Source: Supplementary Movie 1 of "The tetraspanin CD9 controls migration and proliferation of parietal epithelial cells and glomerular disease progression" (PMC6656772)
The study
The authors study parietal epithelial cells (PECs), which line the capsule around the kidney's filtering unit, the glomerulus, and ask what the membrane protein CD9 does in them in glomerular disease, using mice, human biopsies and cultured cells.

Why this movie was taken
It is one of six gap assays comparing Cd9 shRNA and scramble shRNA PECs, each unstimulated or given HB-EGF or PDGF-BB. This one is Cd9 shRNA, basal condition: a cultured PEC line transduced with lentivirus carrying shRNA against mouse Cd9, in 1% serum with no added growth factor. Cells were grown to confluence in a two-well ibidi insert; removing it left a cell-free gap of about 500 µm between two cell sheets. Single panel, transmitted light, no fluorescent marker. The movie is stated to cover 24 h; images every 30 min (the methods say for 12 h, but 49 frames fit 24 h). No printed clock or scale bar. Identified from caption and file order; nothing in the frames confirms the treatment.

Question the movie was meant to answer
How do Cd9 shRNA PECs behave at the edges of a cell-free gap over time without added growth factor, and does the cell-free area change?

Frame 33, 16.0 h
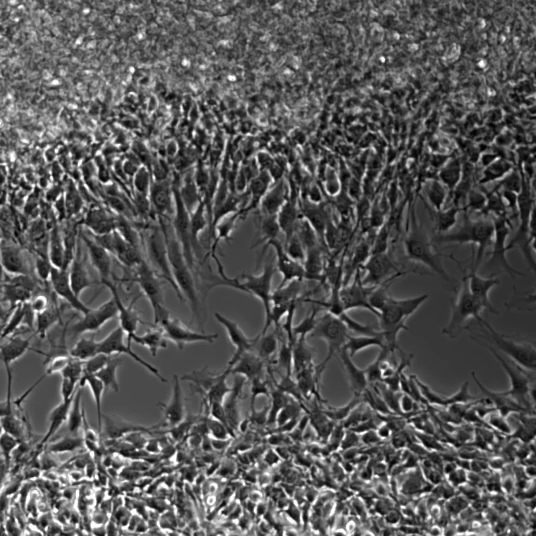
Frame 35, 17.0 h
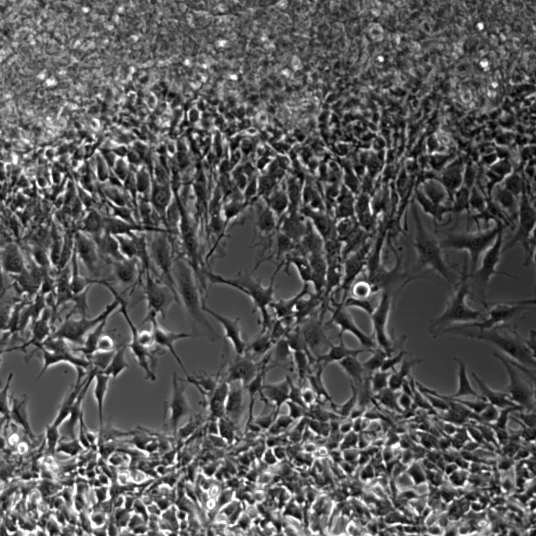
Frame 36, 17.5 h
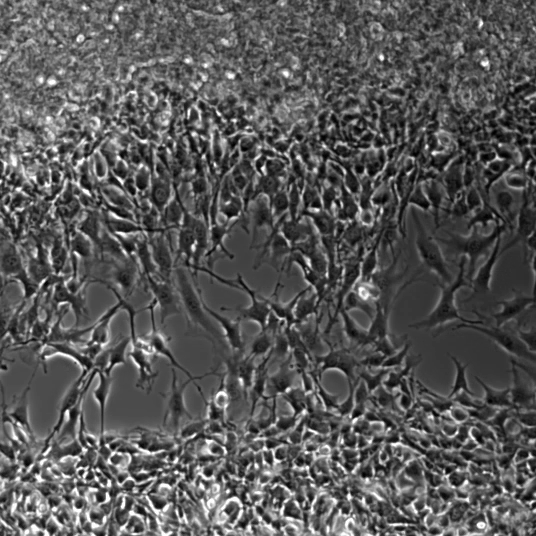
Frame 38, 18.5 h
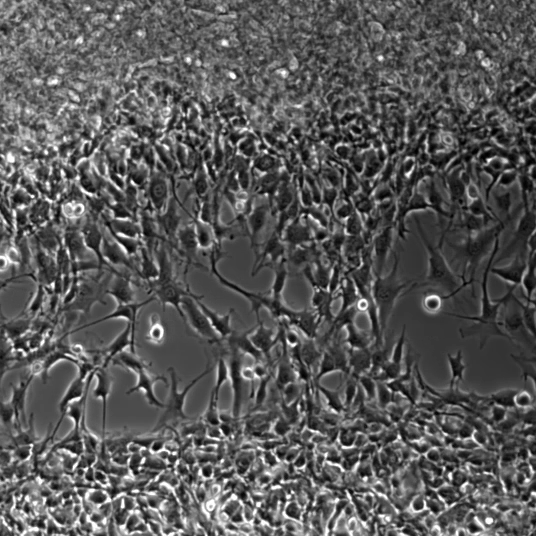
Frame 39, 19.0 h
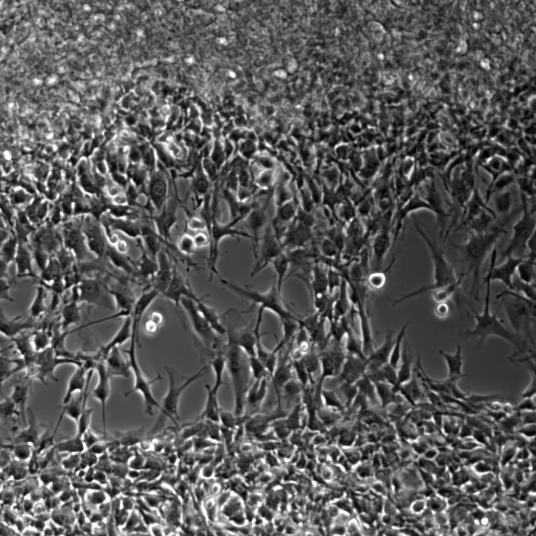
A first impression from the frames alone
Rounding comes as a late wave and coincides with a stall in closure. Frames: bright rounded cells and doublets near the front are few before 12 h and frequent from about 17 h. The free area is nearly level from 18 to 20.5 h, when rounding cells vacate spread area as others re-spread. Established: crowded epithelial cells can enter the cycle after stretch or loss of contact. Inference: gap release may partly synchronise cycle entry, so that proliferation temporarily opposes closure. The timing needs a control because crowded spheres are harder to see early.

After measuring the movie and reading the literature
Gap closure pauses mainly because filling slows
In two movies of Cd9-depleted kidney capsule cells, rounded and dividing cells become common late and closure of the gap pauses at about the same time, but about four fifths of the change into the pause is slower filling and only one fifth is more ground given up; whether division itself slows the filling is untested.

The decisive tests, a cell-cycle block and a gap-free field, cannot be run on these files, and no scramble movie has open area late. What follows is correlation from one field per condition.

The first reader reported that rounded cells appear late and that closure stalls at the same time. Both are seen. In the former gap no rounded cells were detected before 8.5 h; a cluster appears at 13-14 h, and counts are high from about 18 h to the end. The rate per covered area rises too, and pasted cells are recovered at 90% or better near the edge early on. About four round-to-doublet sequences were found by eye, one clearly ending in re-spreading daughters; one cell stayed round for 2 h. Below the gap, detection worsens with time and the last counts rise, so a response there is possible.

Free area falls about 3% of the frame per hour to 12 h, slows, is almost flat at 18-21 h, then falls at 0.9%/h. The HB-EGF knockdown movie has the same rise and a plateau. The other four movies are essentially closed by 8.5-14.5 h.

The reader's inference was that division opposes closure. In 2 of 2 testable movies about 80% of the change into the plateau is lost filling and 20% is added retreat, and closure resumes while rounding is undiminished. Slowing begins before the main rise.

Several measurements point the other way. Freed area lies near rounded cells more than by chance in both movies (11.3 versus 8.1%; 13.5 versus 9.5%). In the HB-EGF movie free area around rounded cells grows while it shrinks at control sites. Net change correlates with counts after 12 h, and retreat per edge length rises by about 30% before falling. Counts also track falling fill, so rounding may act by withdrawing cells from filling, which my split cannot exclude. I hold a minor role for rounding at about 65%. That the free edge shortens and advances less is measured; why is untested.

The paper treats this assay as migration, plots it to 12 h, and measures Ki67 separately in bulk wells. The 24 h values are said to be in source data not available here. Release and medium change cannot be separated as triggers.

Division after sheet release is known: within 1-2 h in dense MDCK sheets, during MDCK expansion and late in fly wounds. Left as new is only the late timing in Cd9-depleted parietal cells and the gain/loss split: a modest case of a known kind.

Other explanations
(a) Rounding/division is the main cause, including by removing cells from active filling. For: items 1-7 above. Against: retreat barely rises, closure resumes with rounding undiminished in 2 of 2 movies. About 25%.
(b) Plateau is a segmentation artefact. For: small holes and thin lamellae are hard to segment. Against: three thresholds agree and holes visibly persist or enlarge in frames 38-43. About 5%.
(c) Rise in rounded cells is only cell number or visibility. Against: rate per covered area rises and pasted cells are recovered early at 0.9 or better near the edge. Covered area is not a cell count, so density could contribute. About 15%.
(d) Death or detachment. For: one cell stays round 2 h; most objects not followed. Against: about 4 round-to-doublet sequences, 1 clearly re-spreading; the paper found no increased apoptosis in Cd9 knockdown cells. About 15% as main component.
(e) Trigger: gap release versus medium supplied after insert removal following overnight 1% serum. The bottom sheet may also rise once recall is considered, so the data do not favour either.

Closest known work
Nearest: PMC7617330 (opened): MDCK stencil removal triggers a mitotic burst within 1-2 h from a G2 pool in dense cycling sheets; contact-inhibited sheets do not respond in the first hours; it cites G0/G1 re-entry after wounding. Same: release of a dense sheet followed by divisions. Differs: here the rise comes at about 13-18 h.
PMC7498264 (opened): division pulse right after stencil removal and coordinated cell-cycle patterns in expanding MDCK sheets. Same kind; different cells, not starved.
PMC11449448 (opened): fly pupal wound, divisions suppressed, then a synchronised burst at 90 min. Same order; minutes rather than hours, in vivo.
PMC13494834 (abstract only): confinement release and cell-cycle activity, modelled.
Left as new: only the late timing in Cd9-depleted parietal epithelial cells and the gain/loss split of a plateau, from two movies. In the passages I read, none tests whether mitotic rounding stalls closure.

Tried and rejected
Rounding as main cause of the plateau: judged unlikely, not excluded. Late visibility as the cause of the rise: rejected near the edge only. Scramble movies as plateau controls: unusable, closed by about 8.5-10.5 h. Comparing rounding rates between movies: rejected, false rings in confluent sheets (a check gallery). Flat bottom-sheet counts as evidence for confinement to the gap: withdrawn, since recall falls and the last bins rise. My earlier statements that the rise repeats in 5 of 5 movies, that several cells were followed to re-spreading, and that it is independent of growth factor and Cd9: withdrawn as wider than the counts.

